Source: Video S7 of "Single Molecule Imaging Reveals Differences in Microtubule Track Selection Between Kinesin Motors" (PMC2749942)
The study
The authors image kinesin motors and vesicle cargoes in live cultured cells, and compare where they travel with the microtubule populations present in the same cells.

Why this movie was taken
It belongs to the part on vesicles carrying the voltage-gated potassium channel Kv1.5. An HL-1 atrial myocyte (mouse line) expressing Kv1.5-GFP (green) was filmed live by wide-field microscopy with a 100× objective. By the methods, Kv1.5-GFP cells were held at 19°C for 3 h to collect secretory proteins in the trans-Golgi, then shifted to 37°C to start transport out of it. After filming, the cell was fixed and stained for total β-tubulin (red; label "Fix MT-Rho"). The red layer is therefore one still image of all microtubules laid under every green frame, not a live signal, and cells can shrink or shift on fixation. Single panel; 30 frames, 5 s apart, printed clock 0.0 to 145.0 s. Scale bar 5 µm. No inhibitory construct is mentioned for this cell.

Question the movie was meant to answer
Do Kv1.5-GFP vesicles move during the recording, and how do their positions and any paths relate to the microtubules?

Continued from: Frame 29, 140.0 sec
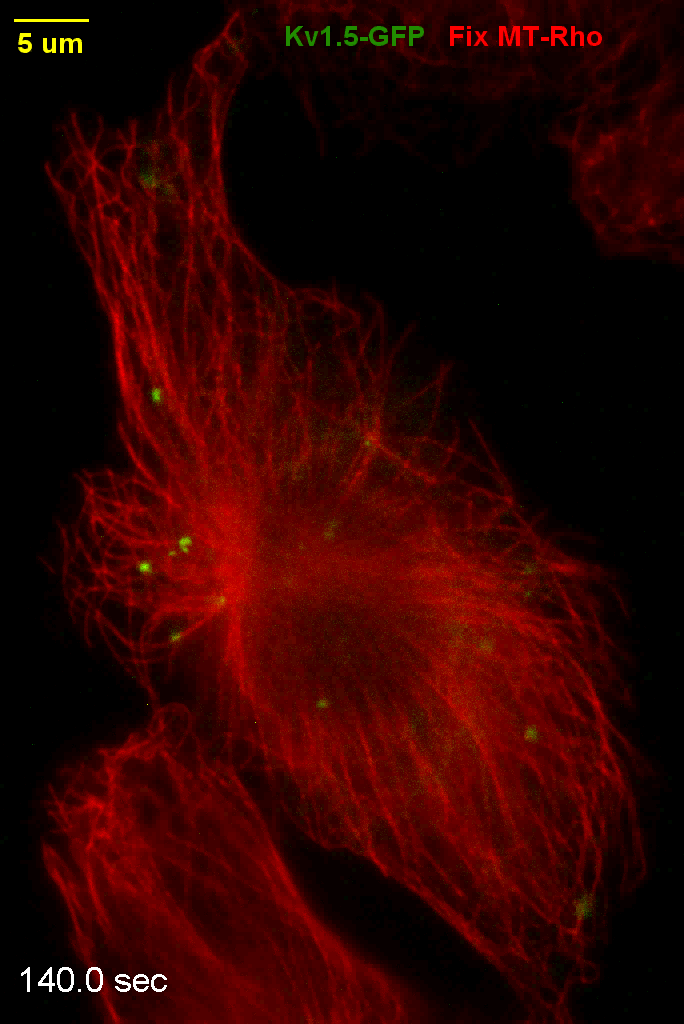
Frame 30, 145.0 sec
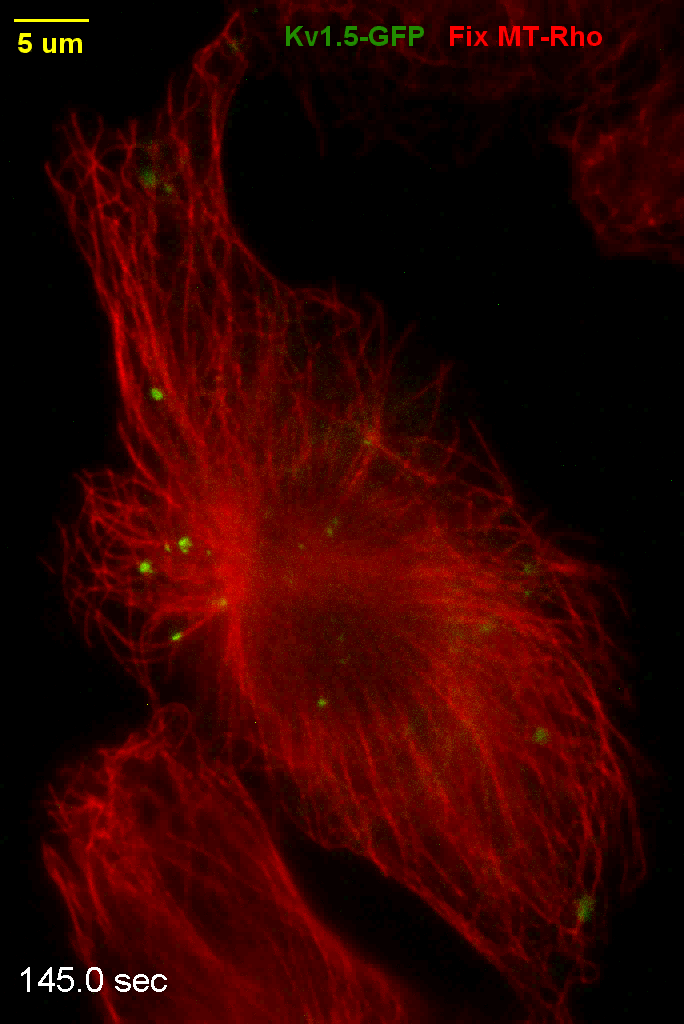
Kv1.5's main outward carrier, nearly at rest at 140 seconds, seems to move again as the movie ends. It shifts about 0.6 µm toward the margin (0.13 µm/s), so it had probably paused rather than docked, but it is now blurred and its position is less certain. It crosses the steep microtubules obliquely, so its track stays unclear; kinesin on a minor track, or drift, would fit. A diffuse carrier nearer the dense microtubule zone shifts about 1.3 µm, but it is blurred and came into view only at 140 seconds, so another carrier entering focus could mimic this.

The carrier on the converging bundle barely moves but now lies elongated along it, consistent with attachment there. The central pair sharpens again and still shows two carriers, supporting the earlier focus-shift reading over fusion. The protrusion-tip carrier recovers only slightly, and the other protrusion and far-margin carriers stay blurred.

Across 145 seconds, then, a few Kv1.5 carriers make short, reversible, motor-like runs while most stay parked. Some paths follow fixed microtubules and others cross them; total tubulin cannot show which microtubule population they use, and no membrane delivery is seen.

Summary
Kv1.5, an atrial K⁺ channel, reaches the surface in membrane carriers that leave the trans-Golgi. Here, Kv1.5-GFP carriers are already dispersed at 0 s within a radial microtubule array, and most stay parked throughout. A few move in short bouts of about 0.1-0.25 µm/s, averaged over 5 s intervals, with pauses and reversals. The most mobile carrier, opposite the dense microtubule zone, goes outward at 30-50 s, creeps back by 90 s, then runs outward at 100-120 s and again from 120 s. It ends about 8 µm from its start, short of the margin. A diffuse central carrier moves over 3 µm outward at 55-75 s, then fades. A small carrier jumps toward the nearer margin at 30-35 s, is back by 45 s, and leaves again at 115-130 s. A carrier by the converging bundle goes inward at 80-95 s, slips sideways by 100 s and is back near its starting place by 120 s. This pattern suggests intermittent motor attachment, probably kinesin outward and dynein inward, although no motor was imaged. Focus drifts, dimming the protrusion from about 70 s and blurring much of the periphery at 140-145 s, which limits tracking there.

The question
The movie answers the question partly. Kv1.5 carriers clearly move: the 0, 45, 100 and 145 s frames show the main carrier's progress, while its neighbours stay put, which argues against bulk flow. The relation to microtubules is less clear. The best matches are the carrier by the converging bundle, which moves in line with it at 80-95 s and lies along it again at 145 s, and the small carrier, whose trips out and back roughly parallel the microtubules beside it. Yet the bundle carrier sits off the bundle at 100 s, and the main carrier often crosses steep bundles obliquely. Dense microtubules make chance overlap likely, and tubulin was fixed afterwards. Total β-tubulin cannot identify a preferred microtubule population, motor dependence or membrane delivery.

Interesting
1. Carriers reverse within seconds, and both the bundle carrier and the small carrier return nearly to where they left. Opposing motors on one cargo could explain this, as purified kinesin and dynein on one vesicle do in vitro (PMC10662051); so could recoil on a tether. Confidence is high for reversal, low for mechanism. Faster imaging with acute kinesin or dynein inhibition would test it.

2. The main carrier changes shape and swings its axis around its runs. It turns toward its path at 35-40 s, but at 105 s it elongates about 50° off its path. It may be a flexible tubule held by motors on crossing microtubules; elongation during motor tug-of-war is known in vitro (PMC10662051). Confidence is moderate for shape change, low for cause. Live two-colour microtubule imaging in three dimensions would help.

3. Two neighbouring spots at the edge of the microtubule-sparse central area, distinct through 70 s, become one elongated spot at 75 s and one compact spot by 145 s. Their summed signal does not fall, and another pair stays resolved, so they probably came together rather than lost focus. Confidence is moderate for close contact, low for fusion, since docking or overlap would look the same. Fast z-stacks with differently labelled cargo and endosomal markers would distinguish these.

